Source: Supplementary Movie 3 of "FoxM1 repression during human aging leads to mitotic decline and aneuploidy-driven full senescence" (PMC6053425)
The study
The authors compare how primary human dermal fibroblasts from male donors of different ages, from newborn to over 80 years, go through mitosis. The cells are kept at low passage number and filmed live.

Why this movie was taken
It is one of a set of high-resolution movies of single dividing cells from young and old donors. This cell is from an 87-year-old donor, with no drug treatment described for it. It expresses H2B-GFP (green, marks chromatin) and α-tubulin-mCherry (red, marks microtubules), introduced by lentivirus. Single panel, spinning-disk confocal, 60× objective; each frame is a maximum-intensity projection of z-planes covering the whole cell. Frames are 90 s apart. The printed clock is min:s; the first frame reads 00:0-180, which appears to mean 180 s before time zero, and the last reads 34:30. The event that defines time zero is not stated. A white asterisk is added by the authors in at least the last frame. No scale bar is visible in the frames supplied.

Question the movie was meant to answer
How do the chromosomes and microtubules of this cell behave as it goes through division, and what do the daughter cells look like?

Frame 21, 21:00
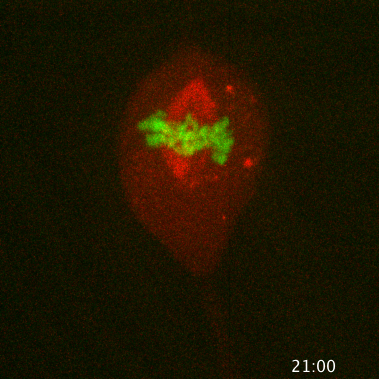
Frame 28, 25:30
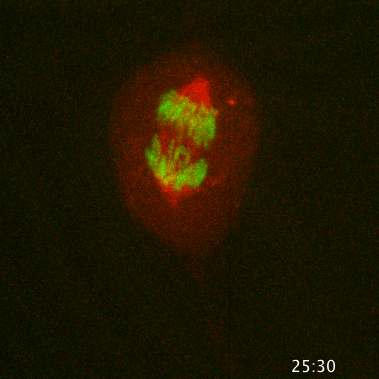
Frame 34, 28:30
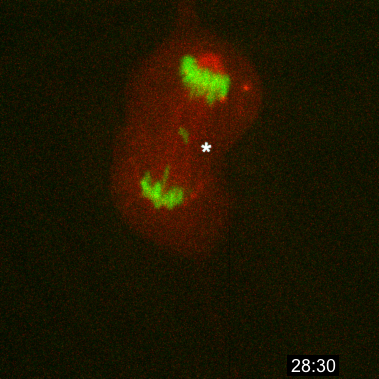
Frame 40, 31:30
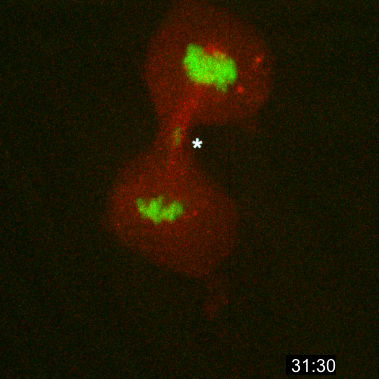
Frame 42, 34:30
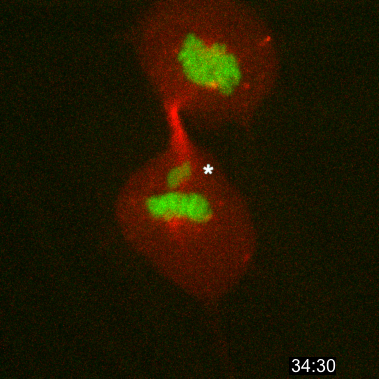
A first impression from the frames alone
The laggard's bend seems to point toward the daughter that does not receive it. Seen: at 25:30 the loop, and at 27:00 the detached arc, appear bent with the apex toward the well-imaged set and the limbs trailing toward the other set. By 34:30 the piece is in the other daughter. Established: a chromatid pulled at its centromere bends into a V with the centromere leading. Inference: if the apex holds the kinetochore, the stronger early pull was toward the daughter that later lost it. It would then have been displaced or re-pulled during telophase, and daughter identity would not be fixed by the anaphase pull. A stretched merotelic kinetochore or a fragment without a centromere could also curve by chance. The shape is close to the resolution limit and seen only in projection.

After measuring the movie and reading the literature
One stray chromosome's brief bend cannot show pull
In one dividing cell from an 87-year-old donor, a stray chromosome is curved toward one daughter for about two time points and ends up in the other, but nothing in the movie shows that the curve reports which way it was being pulled.

What the claim needs first: a centromere mark, unprojected planes and more cells. None is available. This is one stray chromosome in one cell; none of the five other movies opened gave a second scorable case.

A chromosome pulled by its centromere trails its arms, so a bend can suggest the direction of pull. The first reader saw a stray chromosome bent toward one daughter that ended in the other, and inferred an early pull later overruled.

The bend is real for a short time. At 27:00 a detached arc points its apex toward the upper set, 13-16 degrees from the axis. At 28:30 a weaker bend remains on the same side, 40-43 degrees off-axis. Neither is matched by any of 300 straight rods of equal size and brightness at any threshold. At 30:00 and 31:30 it is not reliable, and at frame 41 its side depends on threshold. That is 2 of 5 time points. The piece is in the lower daughter at 34:30.

The earlier loop is not secure. At 25:30 it is a closed ring joined to the lower set, nearly reached by a faint strand from the upper set. Its upper edge and the later arc sit at the same fraction, 0.44, which favours one object, but a forked strand nearby is another candidate.

The path favours an ordinary laggard. From 28:30 to 31:30 (3 of 3 time points) the piece stays halfway between the separating sets, a result robust to most reference choices, and at 31:30 it is at the narrowest part of the cell. Only then does it appear on the lower side. Against this, the fraction rises from 0.44 to 0.51 between 27:00 and 28:30, a small upward shift that a pull could cause; the lower set's departure, or loss of part of its signal, could too.

Depth limits everything. The lower set dims and recovers, and the piece's signal swings, with planes 0.8-1.0 um apart and only projections shown.

The paper prints the key frames and labels the laggard (Fig. 2c); Fig. 6, Fig. 7 and Supplementary Fig. 9 do not analyse bending. Tug-of-war laggards, and micronuclei in daughters, are known. The nearest paper warns that arms need not show the kinetochore.

Seen: a brief bend, mid-spindle residence, late arrival below. Untested: attachment, pull and the cause of the late shift. The observation is partly confirmed; its interpretation is not supported.

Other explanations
1. Projection or incomplete z coverage materially shapes the arc (about 35%, overlaps with the main reading). For: signal of the lower set and piece falls and recovers, haze beside the piece at 30:00. Against: at 27:00 the ratio is still 0.87, so loss was modest when the arc was clearest.
2. First reader's reading: apex marks the centromere and a stronger early pull toward the non-receiving daughter, later overruled (about 10%). For: upward bend at 27:00 and 28:30, more than any matched straight rod; shift 0.44 to 0.51; late arrival on the lower side. Against: no centromere marker; bend not reliable after 28:30; no progress beyond the midpoint to 31:30; ring at 25:30 joined to the receiving set.
3. Fragment without a centromere, or chromatin stretched between the sets (about 15%). For: faint strand from the upper set to near the ring at 25:30; midzone residence. Against: no thread above background at 27:00, though a fine one would not show.
4. Ring and arc are different chromosomes (about 35%, compatible with all). For: 90-s gap, rival forked strand. Against: ring's upper edge and arc share x position and fraction 0.44.
5. Pure noise (under 2%): excluded at 27:00 and 28:30 by matched controls.

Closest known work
Nearest opened: PMC8629432 (Sen et al. 2021; passages). Stretched lazy kinetochores persist more than unstretched ones (50% vs 14%); tug-of-war model; micronuclei can form even when the chromosome ultimately moves toward the correct daughter; bulky arms do not always represent kinetochore position. Same: persistent laggard. Differs: labelled kinetochores in 3D every 4.7 s; no bend-versus-destination score in the passages read.
PMC10082326 (review; passages): uneven merotelic attachments favour the correct daughter, balanced ones give long-lasting laggards.
PMC6505630 (passages): laggards become micronuclei in a daughter; furrow trapping never seen by its authors for first-time laggards. Here the piece is at the furrow plane at 31:30 and clear of the midpoint by 34:30.
PMC7618924 (passages): passive inheritance of micronuclei in embryos.
PMC5966435 (passages): microtubule occupancy favours segregation of merotelics.
Cimini 2001/2004 and Orr 2021: only as cited there, not opened.
Left as new: one cell's arm-bend direction against its destination, a description without a tested meaning.

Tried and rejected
Noise resampling of the real frames measures only noise sensitivity, so matched straight rods were added. That overturned my draft statement that the 28:30 bend was indistinguishable from straight. My draft argument that the ring began nearer the receiving daughter is weakened: its upper edge lies at the same 0.44 as the later arc, and the lower-set mask includes the ring. Summed green signal as DNA content was rejected (projection, z loss). No um sizes are given (no scale bar in the movie). Narrowest-width readout before ingression (25:30, 27:00) was not used.

